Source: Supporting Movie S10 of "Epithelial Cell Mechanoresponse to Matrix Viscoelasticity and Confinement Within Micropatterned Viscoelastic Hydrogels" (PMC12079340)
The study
The authors make polyacrylamide hydrogels whose stiffness and stress relaxation can be set separately, coat them with fibronectin, and test how single MCF-10A human breast epithelial cells spread, adhere and migrate on them. The four gels are soft (about 0.3 kPa) or stiff (about 3 kPa), each in an elastic or a viscoelastic version.

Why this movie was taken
It is one of four live actin movies, one per gel. Here a single MCF-10A cell sits on the stiff viscoelastic gel, with uniform (not line-patterned) fibronectin. The only channel, in grey, is SPY555-FastAct, a live dye that labels fast-polymerizing actin filaments. Confocal microscopy, 40x oil objective, 37°C. The paper states one image per second for 2 min; the printed clock (mm:ss) runs from 00:00 to 01:57, and this file has 34 frames, so about 3.5 s apart on average. Scale bar 10 µm. The signal at the right edge is not identified by the paper.

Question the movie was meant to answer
What shape does the cell have on this gel, and how, if at all, does actin move near its edge over two minutes?

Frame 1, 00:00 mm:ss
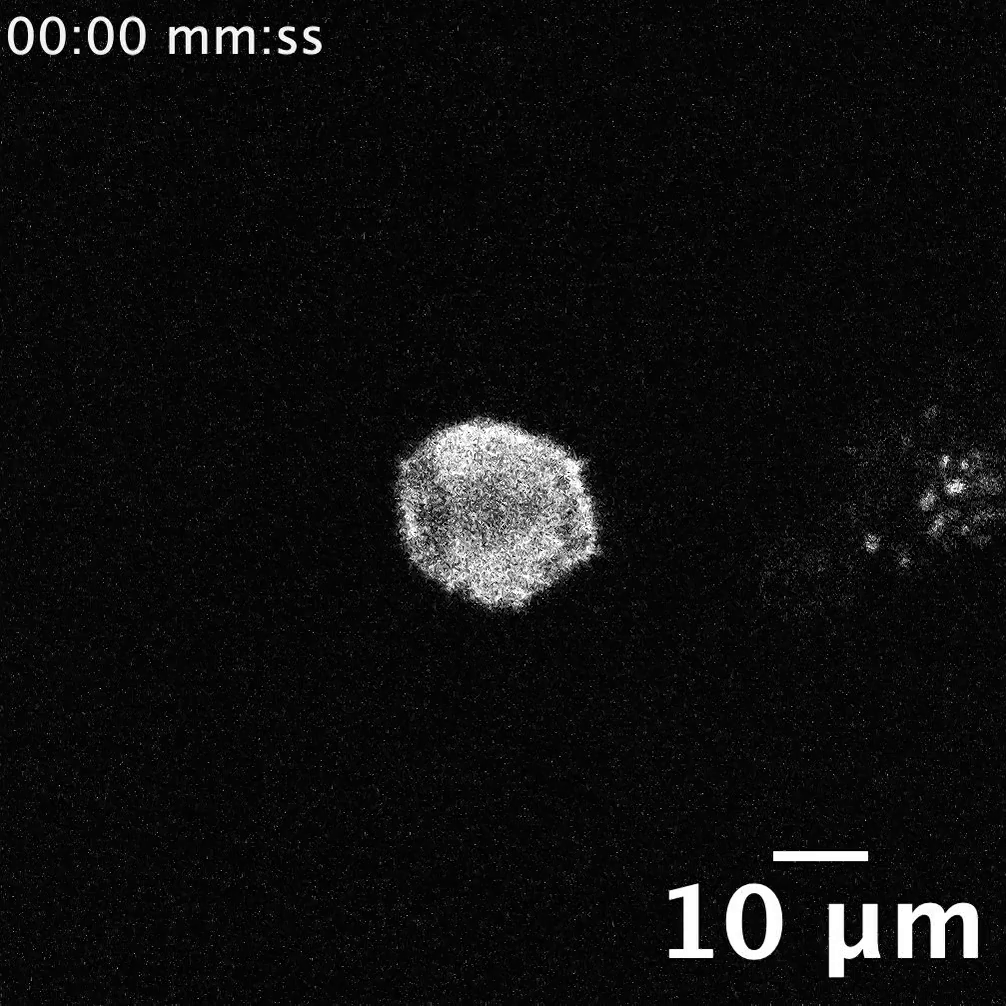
A single MCF-10A breast epithelial cell is holding onto a fibronectin-coated gel that is stiff but relaxes stress under load. In adherent cells generally, integrins grip fibronectin and connect through a molecular clutch to actin. Filaments polymerizing at the edge push the membrane outward, while myosin pulls the network rearward, and the balance between this flow and the clutch's grip decides whether the cell spreads. A viscoelastic gel adds a time-dependent element, because the matrix can yield while the clutch is loaded. The experiment asks what shape the cell takes under these conditions and whether actin moves at its margin over two minutes.

At the start the cell is compact and poorly spread, about 20 µm across, with no broad lamellipodium and no obvious front or rear. FastAct labels actin throughout the cell, more strongly along parts of the margin, which probably reflects cortical actin. The slightly angular outline, with small corners on its flanks, could mark local adhesions or short protrusions, though adhesions are not labelled. The dimmer centre may be where the nucleus excludes filaments. No stress fibres are resolved at this noise level. One frame cannot tell whether the cell is stably rounded, still spreading or retracting. The neighbouring puncta remain unidentified.

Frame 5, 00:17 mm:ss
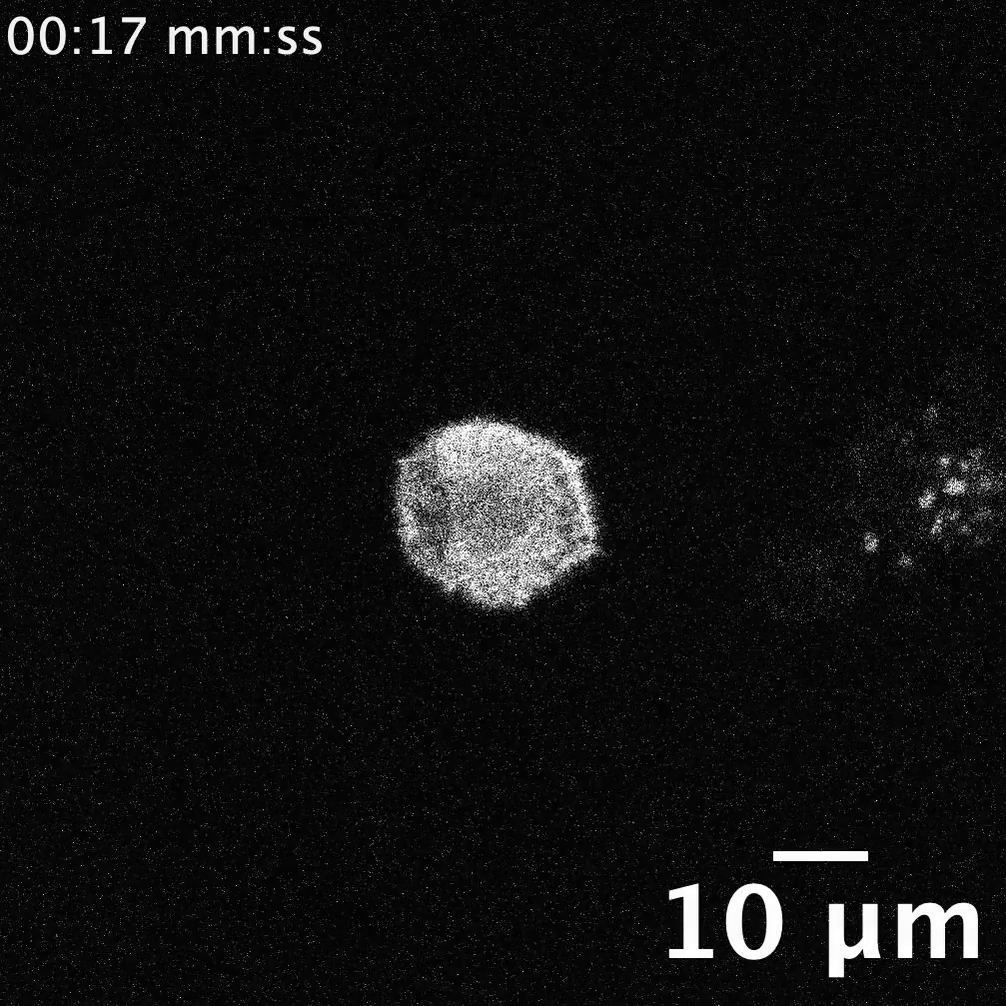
The cell nearly keeps its footprint over these 17 s, so protrusion and retraction at its margin are either balanced or both weak. A lamellipodium advancing at a few micrometres per minute, as in many spreading cells, would have moved the edge by roughly a micrometre, and no such advance appears. The margin facing the neighbouring puncta holds to within about 0.05 µm. The opposite flank sits 0.1–0.2 µm farther out, which is too little to call a protrusion because the first frame was grainier. No FastAct feature can be followed moving inward, although slow or fine retrograde flow could be lost in the noise.

The corners on the puncta-facing flank stay in place, which favours anchored points over passing protrusions. Between them, actin forms a nearly straight band at the margin, now easier to see. This is probably cortical actin held taut between adhesions by myosin, though neither tension nor adhesions are measured here. The actin-poor patch inside the opposite flank is also clearer, but for the same reason this need not mean filaments have been lost.

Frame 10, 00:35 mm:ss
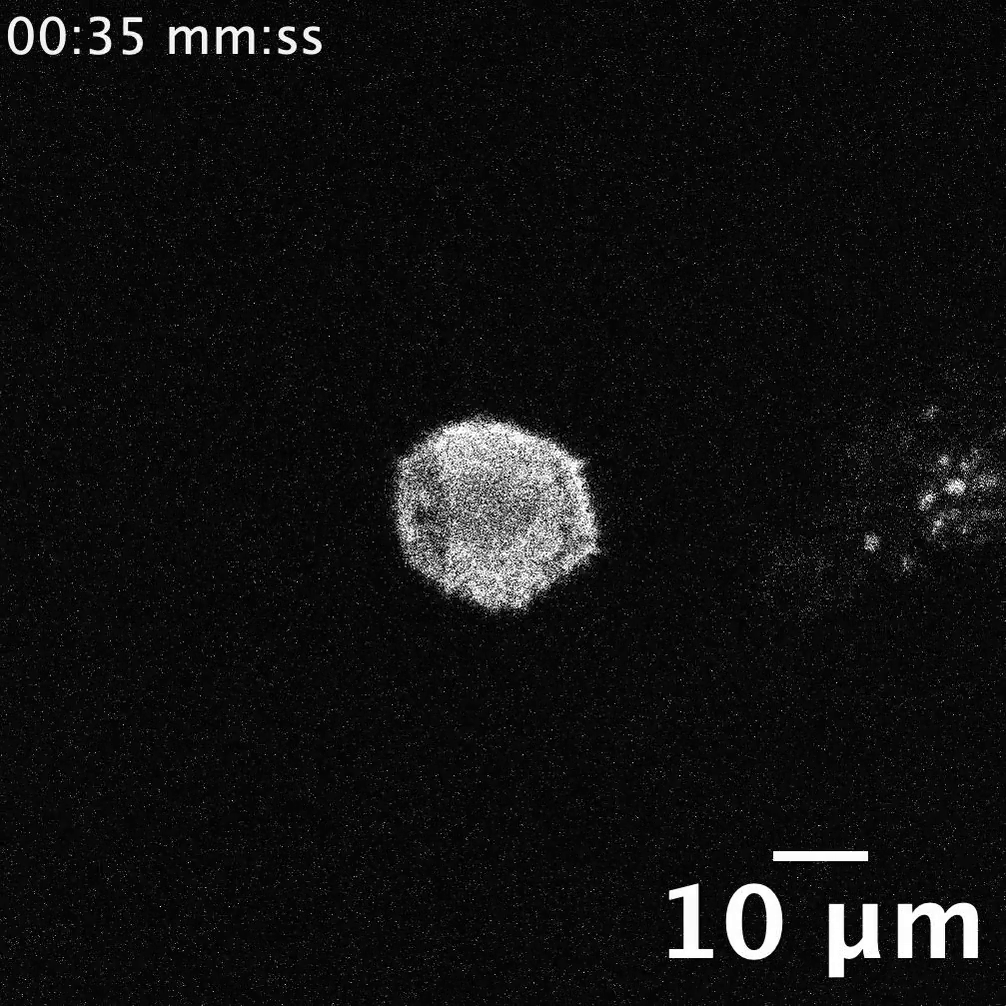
The cell holds its grip on the side facing the puncta while the opposite flank begins to creep outward, by about 0.1 µm in these 18 s. That step is small but exceeds the scatter between frames, and the corner on that flank moves with it. The lowest bulge also sits about 0.1 µm farther out than at 17 s. This is far slower than a vigorous lamellipodium, so weak actin assembly that slightly outpaces inward pull is one reading, and gradual flattening of the cell is another. Cortical actin typically turns over within a few tens of seconds in other cells (PMC6080608), so even the stationary margin is probably being rebuilt in place rather than built from static filaments. This movie cannot show that turnover directly.

The corners flanking the straight actin band have not been drawn inward. If they are adhesions under myosin load, the gel is not yielding beneath them by an amount resolvable here. Weak traction, or stress that has already relaxed, would look the same.

The band and the actin-poor patch inside the creeping flank both persist. The patch is therefore a lasting region with little filament signal, perhaps an organelle or a thinner part of the cell. No inward actin flow can be followed.

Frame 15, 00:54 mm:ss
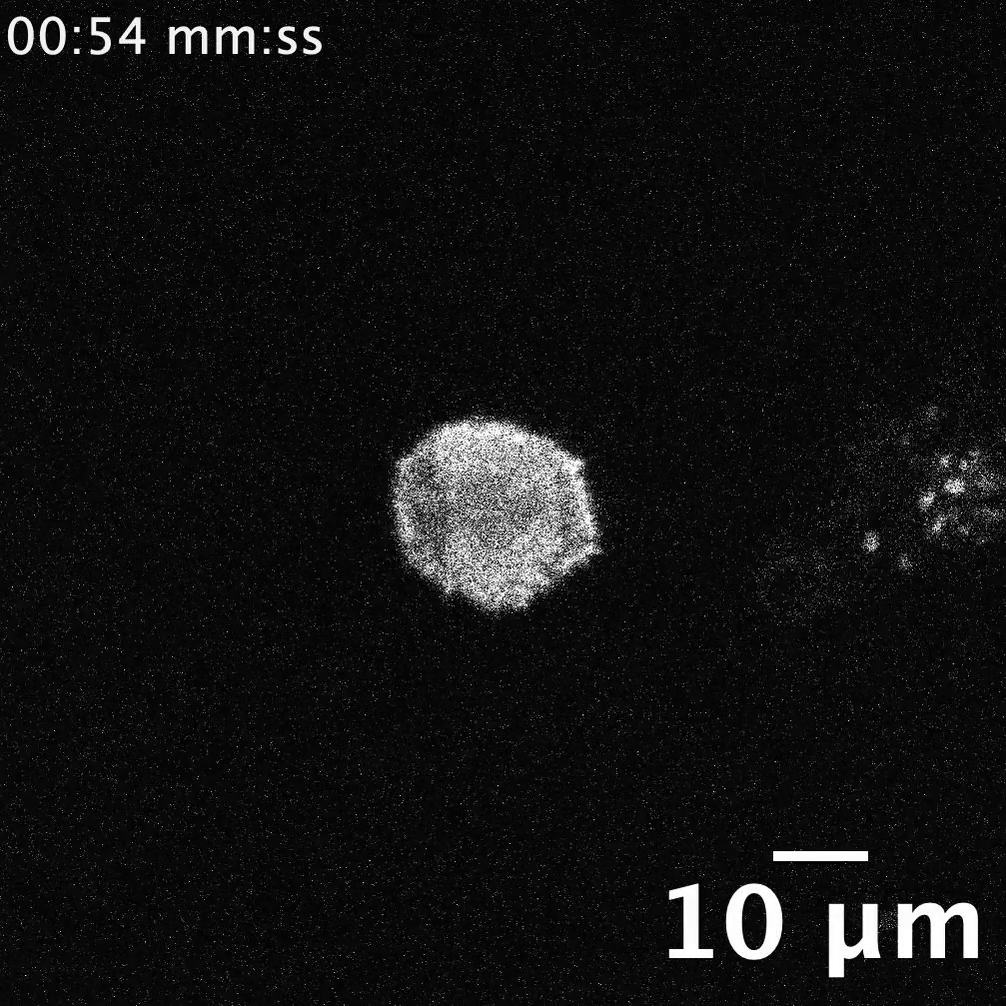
The cell keeps creeping outward on the flank away from the puncta, by about another 0.1 µm between 35 and 54 s, while the straight actin band on the other flank stays where it was. The marginal actin of the moving flank shifts outward with its edge, so filaments are being added or carried forward there, at a net speed of a few tenths of a micrometre per minute. The fixed band argues against stage drift. Slow spreading on one side would explain the asymmetry, though flattening of that side could contribute.

The corner of the band nearer the lowest bulge holds its place. The tip of the other corner may have drawn in by about 0.1 µm, close to the detection limit, so creep of a relaxing gel under a loaded adhesion is possible but not shown. FastAct signal in that corner is about 5% stronger than before. Local filament gathering at an anchor could do this, but the gain is close to the flicker between frames.

The actin-poor patch inside the creeping flank remains, and so does its darkest spot, so it is a stable part of the cell's architecture rather than a passing gap between filaments. No directed inward actin flow can be followed.

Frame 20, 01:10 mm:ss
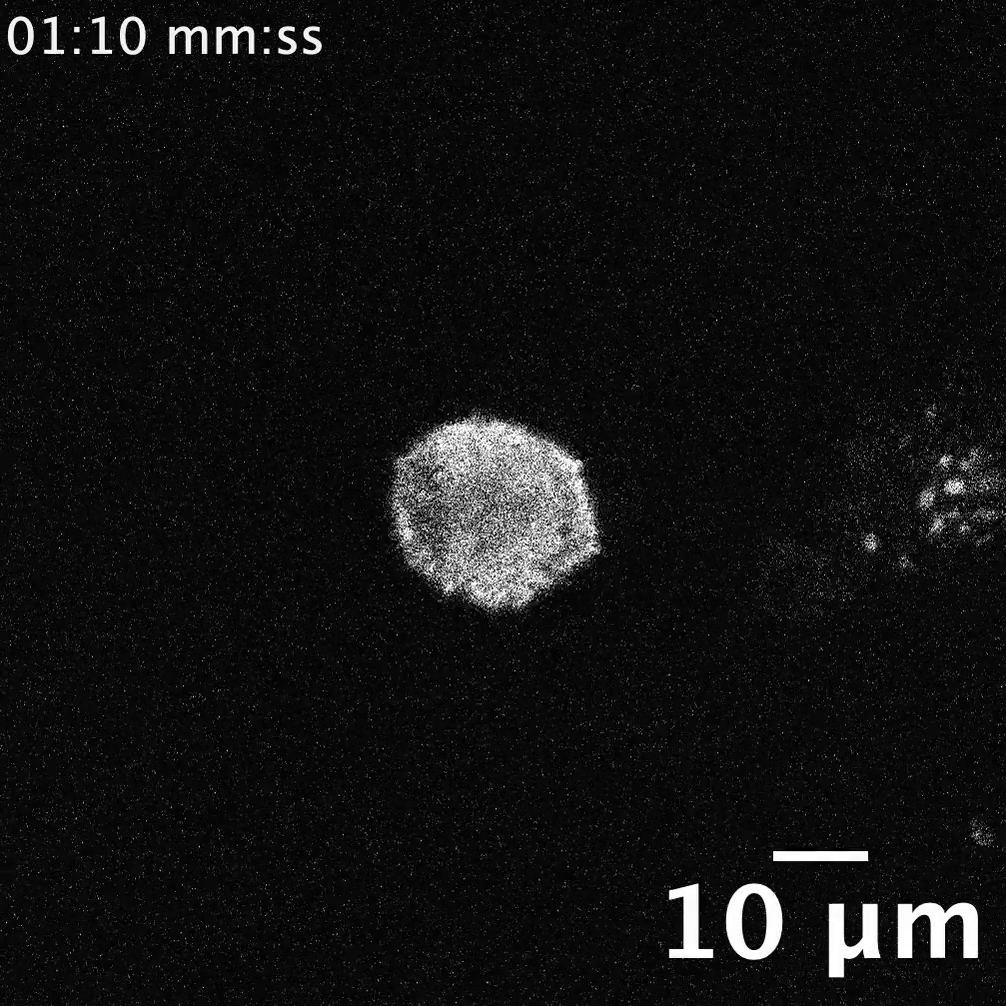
The cell stays compact and angular at 70 s, but its margin is not equally quiet all round. The flank away from the puncta gains roughly another 0.1 µm between 54 and 70 s, bringing its advance to about 0.35 µm since the first seconds, at a nearly constant rate of about a third of a micrometre per minute. The margin facing the puncta is fixed except at one end of the straight actin band, where the tip of the corner farther from the lowest bulge draws in by about 0.2 µm as its slightly raised FastAct signal settles back. A fine protrusion shortening at that corner, or an anchor slipping or being pulled into the yielding gel, would each look like this. Adhesions and gel movement are not labelled.

The lowest bulge also slips back by about 0.1 µm, so small local retractions coexist with the steady creep of the far flank. The actin-poor patch inside that flank does not fill in: its FastAct signal relative to the rest of the cell is unchanged or slightly lower. No FastAct feature moves steadily inward from the edge, so any retrograde flow remains below what these frames resolve.

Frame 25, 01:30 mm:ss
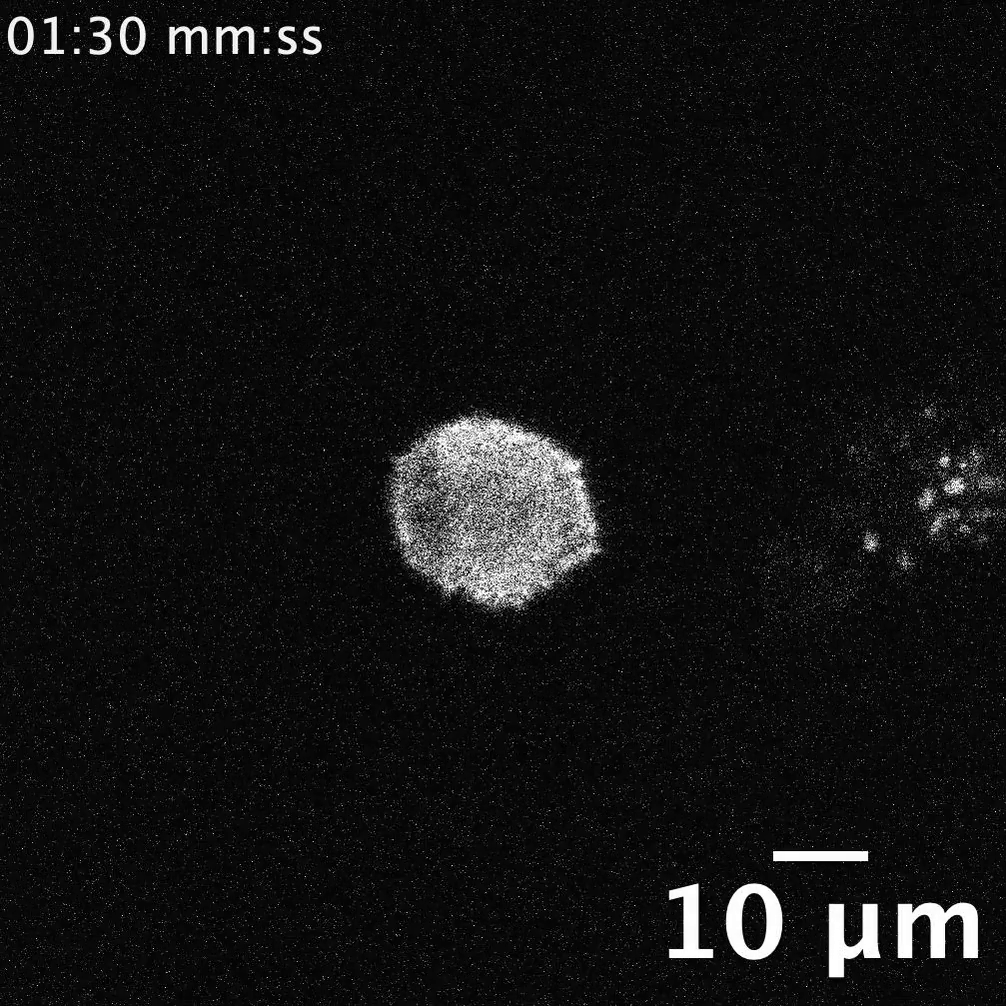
The cell is still poorly spread at 90 s, but one side of it continues to protrude very slowly. The flank away from the puncta is now about 0.45 µm beyond where it was in the first seconds, having moved at close to 0.3 µm per minute throughout, while the straight actin band opposite has not shifted measurably. Even a slow lamellipodium of 1 µm per minute would have carried that edge three times as far. The cell is therefore probably spreading weakly on one side rather than arrested all round, although flattening could add to the shift. Whether weak assembly, a taut cortex or poor grip on the relaxing gel keeps it so slow cannot be told from actin alone.

The notch beside the lowest bulge deepens in this interval from about 0.2 to 0.4 µm, as the small knob on its far-flank side moves slightly outward and the notch itself stays or draws in a little. One stretch of margin is thus held while its neighbour advances, as an anchored or contracted point in the cortex would do.

The actin-poor patch keeps its position behind the advancing flank and is slightly darker than at the start. FastAct along the margin flickers without any feature travelling inward, so coherent retrograde flow remains undetected.

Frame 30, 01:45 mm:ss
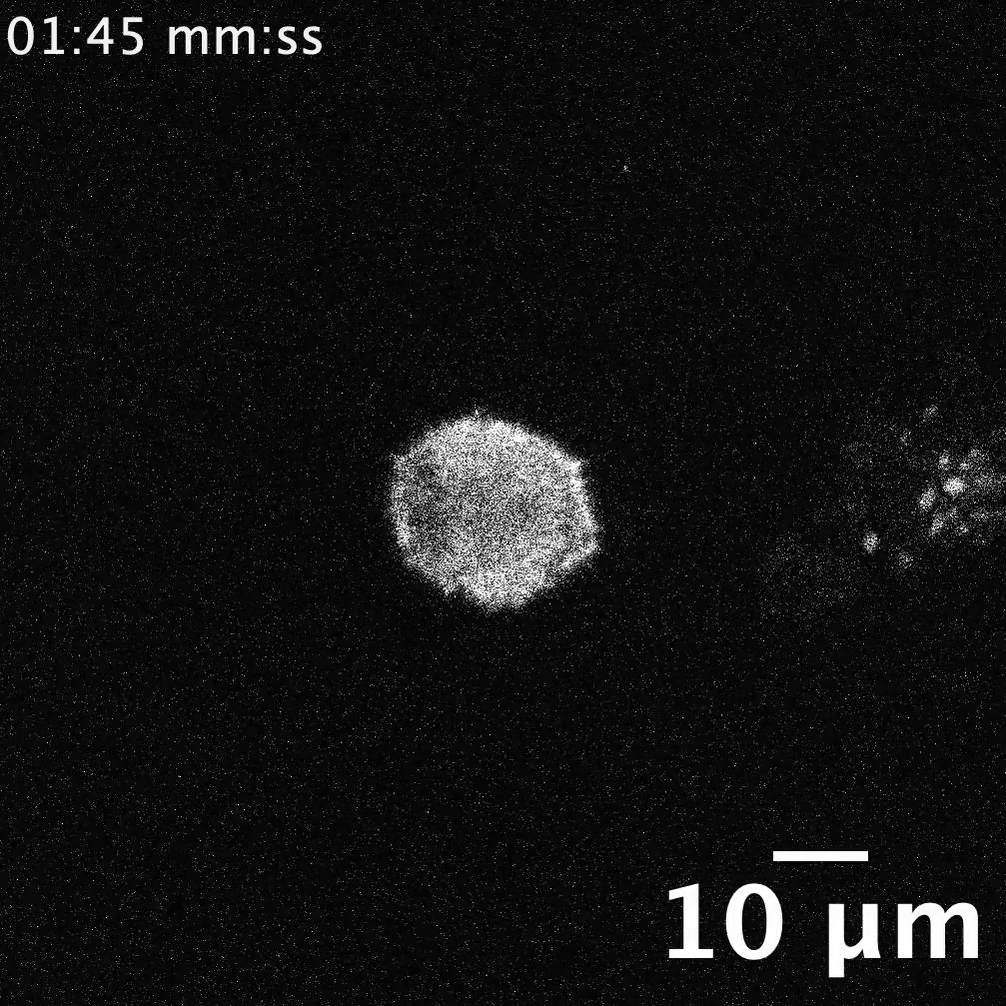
The cell still has its compact, angular shape at 105 s, and it now adds a fine point of protrusion to the slow creep of its far flank. A narrow actin-containing nub becomes clear at the top of the cell at 105 s, reaching roughly 0.5 µm beyond the edge beside it, after a faint rise in signal there from 90 s onward. It could be a short filopodium, in which bundled filaments push out the membrane, though one clear frame does not settle that. The flank away from the puncta gains a little under 0.1 µm, to about 0.55 µm since the first seconds, and the top edge as a whole has advanced by about 0.2 µm.

The side facing the puncta stays put. The corner nearer the lowest bulge looks blunter because its fine tip has shortened by 0.1–0.2 µm, close to the measuring limit. Between that corner and the bulge, an actin-poor slit lies about 1 µm inside the bright marginal line. It has kept nearly the same contrast since the first frames, so marginal actin there forms a lasting strand set apart from the interior. A cortical bundle is a likely identity.

The actin-poor patch inside the creeping flank persists. No FastAct feature moves steadily inward, so coherent retrograde flow is still not resolved.

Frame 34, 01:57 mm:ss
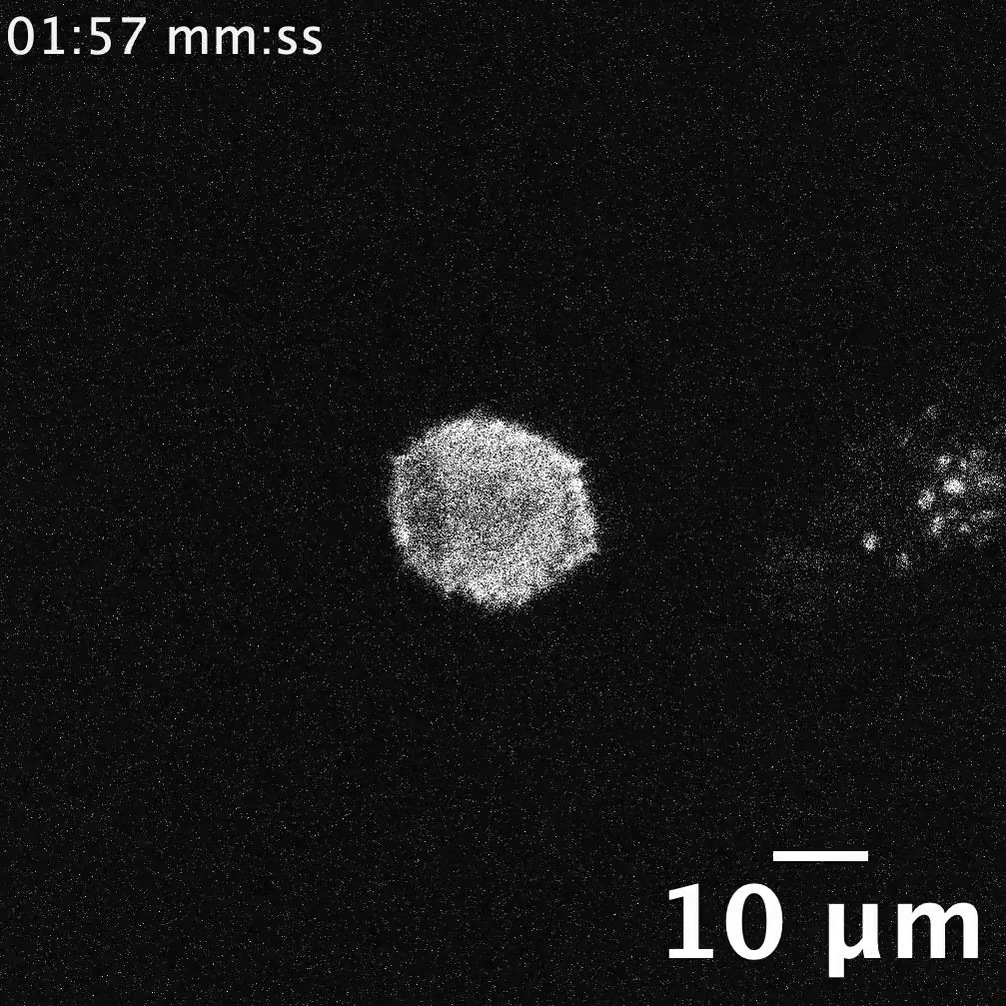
The cell ends the two minutes compact and angular, about 20 µm across, but slightly more spread on one side. The flank away from the puncta has moved out by about 0.6 µm, and by nearly 0.8 µm at its fastest point, a net speed of 0.3–0.4 µm/min. The top has gained about 0.25 µm. The straight actin band opposite has stayed within about 0.1 µm, apart from one corner tip drawn in by about 0.2 µm. The marginal actin of the moving flank has advanced with the edge and locally dimmed by about 15%, more than the cell as a whole, which would fit a rim being stretched thinner as it spreads.

The nub at the top persists in every frame from 105 to 117 s, so it is a real small protrusion rather than noise, and a short filopodium is the likeliest identity. The slit behind the margin between the bulge and the nearer corner is also still present, which supports a separate marginal actin strand there.

No FastAct feature travels inward: the actin-poor gaps behind the band have drifted by less than about 0.1 µm/min. Coherent flow of lasting structures is therefore unlikely there, though a fine network replaced within seconds could still flow unseen. A weakly engaged clutch on the relaxing gel is one plausible cause of the poor spreading, but traction and adhesions are not measured here.

